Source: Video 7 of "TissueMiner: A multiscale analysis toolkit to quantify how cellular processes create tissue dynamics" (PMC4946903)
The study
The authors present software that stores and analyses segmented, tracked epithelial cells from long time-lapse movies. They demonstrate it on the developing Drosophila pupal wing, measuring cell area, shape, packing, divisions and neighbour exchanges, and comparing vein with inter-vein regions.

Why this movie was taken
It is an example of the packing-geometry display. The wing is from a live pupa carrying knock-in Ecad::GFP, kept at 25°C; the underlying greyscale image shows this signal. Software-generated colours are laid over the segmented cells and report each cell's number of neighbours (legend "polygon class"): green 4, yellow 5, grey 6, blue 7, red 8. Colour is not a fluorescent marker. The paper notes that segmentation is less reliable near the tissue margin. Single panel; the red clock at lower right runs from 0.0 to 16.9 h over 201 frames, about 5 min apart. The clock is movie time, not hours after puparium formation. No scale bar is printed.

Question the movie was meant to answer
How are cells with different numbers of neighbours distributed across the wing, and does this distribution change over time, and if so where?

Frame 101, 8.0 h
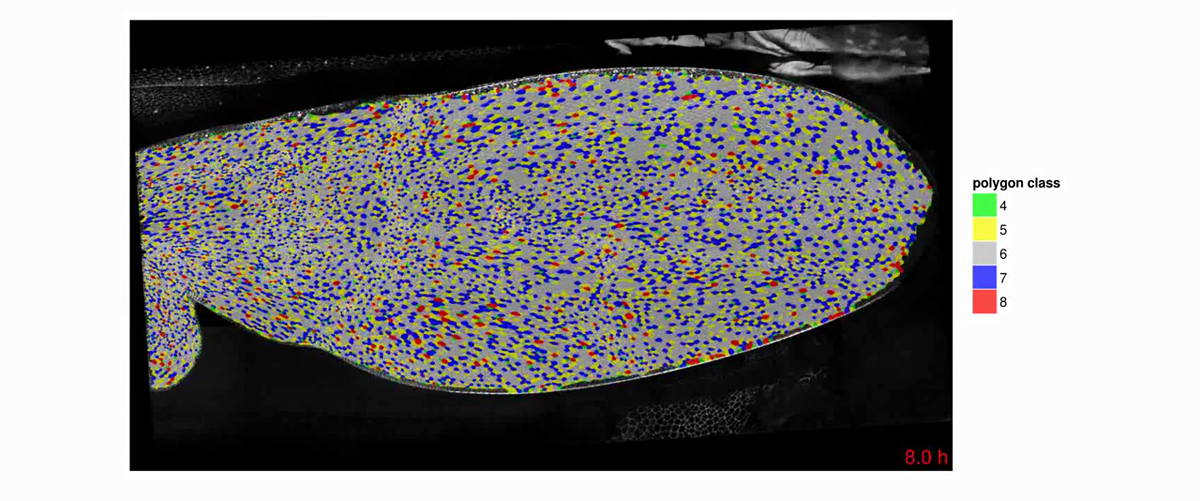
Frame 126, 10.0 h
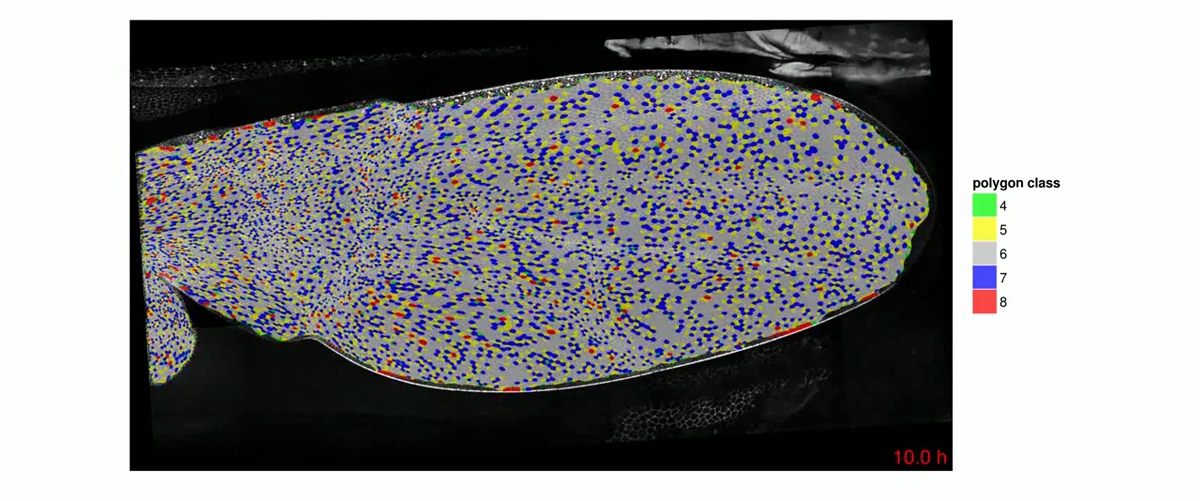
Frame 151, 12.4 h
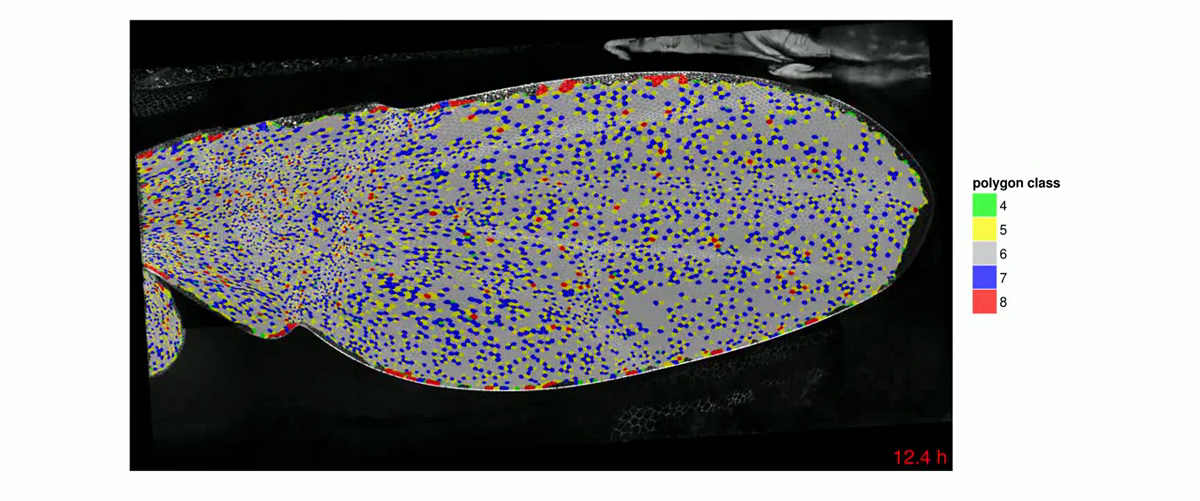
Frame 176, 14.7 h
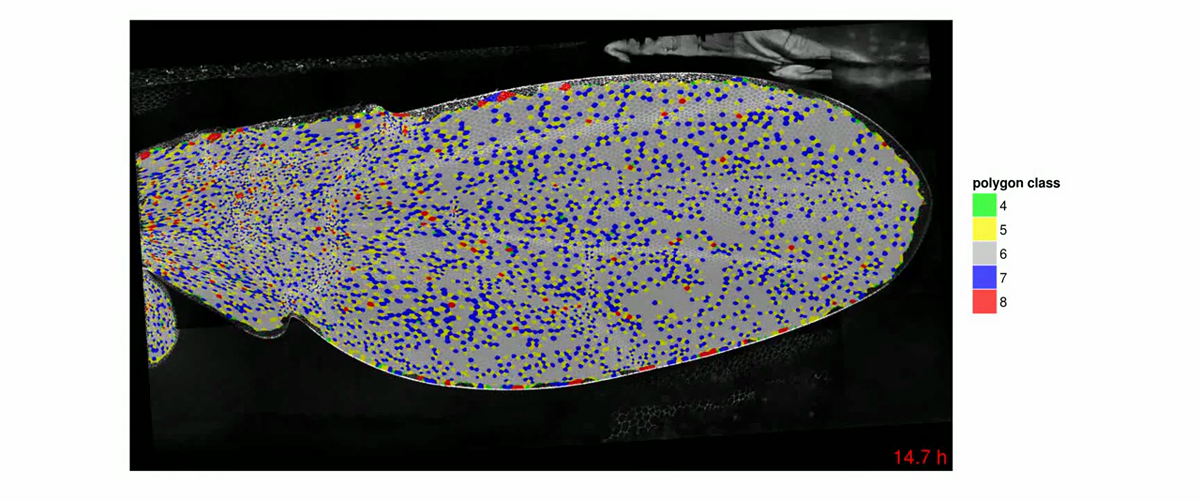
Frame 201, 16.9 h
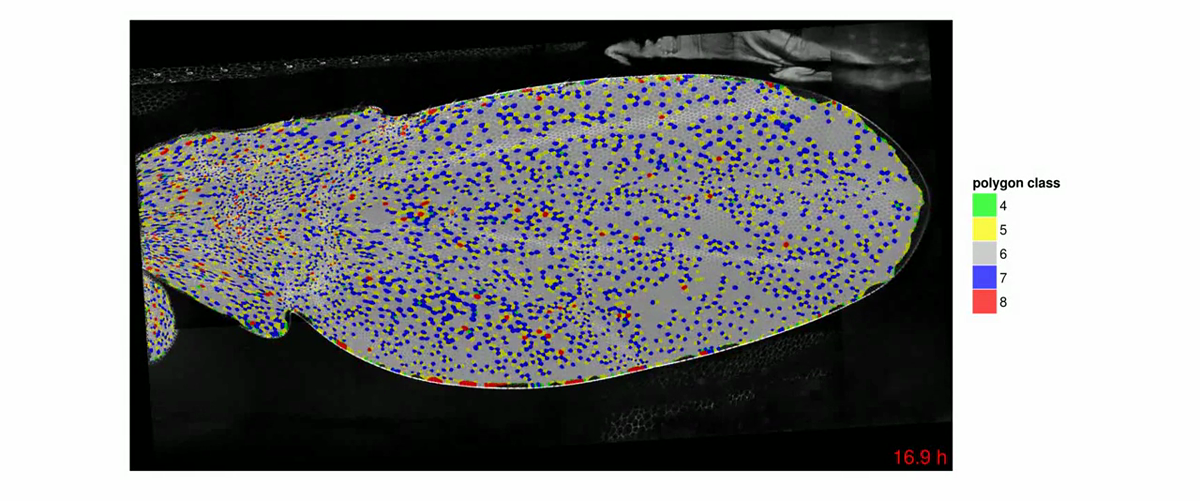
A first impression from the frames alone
The best and worst ordered posterior territories lie on opposite sides of the posterior crossvein. Seen: a coherent six-neighbour territory persists distal to the crossvein from about 12 h. Dense five-seven clusters, often strung along the proximal-distal axis, persist proximal to it. My notes give six-neighbour cells about 70-75% of the area distally and 50-55% proximally at the end. From companion displays: the proximal side divides until about 10 h and stays more stretched. Yet about 7 h without further division does not close the gap. Inference: late division sets up the contrast, and residual tension, wider cell-size spread or slow exchange preserves it. The crossvein may act as a mechanical or fate boundary, or simply coincide with the edge of the late-dividing zone.

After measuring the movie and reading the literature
Wing cell order differs between two posterior compartments
In the one fly pupal wing shown, the patch between veins L4 and L5 beyond the posterior crossvein ends up more honeycomb-like than the patch behind vein L5, but the crossvein itself is not where order changes, and the cause is untested.

Everything here comes from one wing; a second wing, crossveinless wings and blocked division were not available, so the cause is untested.

As the pupal wing matures its cells settle toward a honeycomb. The reader proposed that the best and worst ordered posterior patches face each other across the posterior crossvein. The difference in order is real; the landmark is wrong. At the end about 634 of 830 cells in the distal L4-L5 compartment have six neighbours, against 583 of 946 behind vein L5 and 179 of 288 in the small compartment that actually touches the crossvein's proximal face. By area these are 0.70, 0.57 and 0.59, and the first differs from the other two beyond block-bootstrap error. 'Best' is shared: distal L3-L4 cannot be separated from distal L4-L5.

The dense five-seven clusters lie mainly behind L5. Order does not jump at the crossvein: the steepest change is about 40 pixels beyond it, and the neighbouring L3-L4 interval shows a similar rise at that level with no crossvein there. Behind L5 order climbs from the vein toward the margin, 0.48 to 0.66.

The best account I can give is leftover stretch. The paper's own elongation plot shows distal L4-L5 almost fully relaxed while the other two remain stretched (by eye), and across the blade more stretched and more size-mixed blocks are less ordered. It is a modest account. The regression explains 23% of the variance, under-predicts the distal patch, and inside that patch neither factor tracks order; behind L5 the stretch correlation mostly reflects distance from the vein. Late division remains a rival: it matters at frames 126-143 and the twice-divided share also falls outward behind L5. But the compartment beside the crossvein divides early and is as poorly ordered. Slow exchange is not supported: six-neighbour identity turns over no more slowly behind L5. I earlier read the patch behind L5 as stalling on its own; its late flatness is not separable from its neighbour's gain and is shared by three other compartments.

The source prints the same map (Fig 2D') without describing or plotting regional packing in the passages and figures read. A later paper scored the distal patch at about 80% six-sided at 30 h. What remains new is the comparison with its neighbours. A preprint readable only as an abstract links cell-size heterogeneity to wing crystallisation and may contain more.

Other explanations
1. Late division (about 20%). For: postL5 divides last (Fig 3B) and most often twice (0.60 of area); behind L5 the twice-divided share falls outward 0.69 to 0.43 as order rises; generation has an independent effect at frames 126-143 (-0.22 +/- 0.08), and tracks order inside distal L4-L5 at frame 143 (-0.47) and inside distal L3-L4 at frame 201 (-0.40). Against: proximal L4-L5 divides early with 0.23 twice-divided yet is as poorly ordered; no independent effect at frame 201 (-0.04 +/- 0.09); behind L5 its correlation is +0.14 with depth held fixed.
2. General proximal-to-distal and vein-to-margin gradients of unknown cause (about 20%). For: position x correlates +0.38; distance behind L5 is the strongest predictor in postL5 (+0.68). Against: depth has no effect in distal L4-L5 (+0.13) and reverses in L2-L3 (-0.46).
3. Crossvein as boundary (about 5%). Against: no step there, and a similar rise in L3-L4 without one.
4. Slow exchange preserves disorder (about 5%). Against: kappa of six/non-six after 12 frames is 0.24 behind L5 and 0.44 distally, so turnover is not visibly slower; deformation and flicker also lower kappa.
5. Segmentation artefact (about 5%). Against: raw Ecad resolves cells; 1-frame kappa 0.75 vs 0.77.

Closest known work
Nearest opened: PMC8572004 (passages; RASSF8, 2021). It scored polygon class between L4 and L5 distal to the posterior crossvein at 22, 26 and 30 h, about 80% six-sided in wild type. Same: the ordered patch (I get about 76% at 31.9 hAPF). Left as new: the comparison with the patch behind L5 and with proximal L4-L5, not found in the passages read (that paper also scored a region across L3).
PMC13738917 (only the abstract was available): cell size heterogeneity controls wing crystallisation and shear speeds it. Same: size spread linked to order. Differs: the abstract gives no regional map; the full text could not be read and might.
PMC4574473 (passages): suggests elongation-directed T1s may increase hexagonal order; no regional packing found in the passages searched.
PMC5711895 (passages): hexagonal packing in the pupal wing under Crumbs loss; no regional comparison in the passages read.
Classen 2005 is cited by the source, not opened.

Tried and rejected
A stall unique to postL5: not supported. An order step at the crossvein: not found. Elongation as the local cause inside postL5: largely shared with distance behind L5 (partial -0.23). Elongation or size spread as predictors inside distal L4-L5: null at frame 201, though size spread was -0.56 there at frame 143. Size spread in postL5: null at frames 126, 143 and 176 (-0.12, 0.01, -0.24), -0.41 or -0.32 at the end depending on blocks used. First area read-out: rejected, as segmented and colour-read areas correlated only about 0.3 and the colour bar is ambiguous at low area; replaced by chroma inversion above 130 px. Late division as sole cause and slow exchange: not supported. Literature searches for regional wing packing found only the papers named.

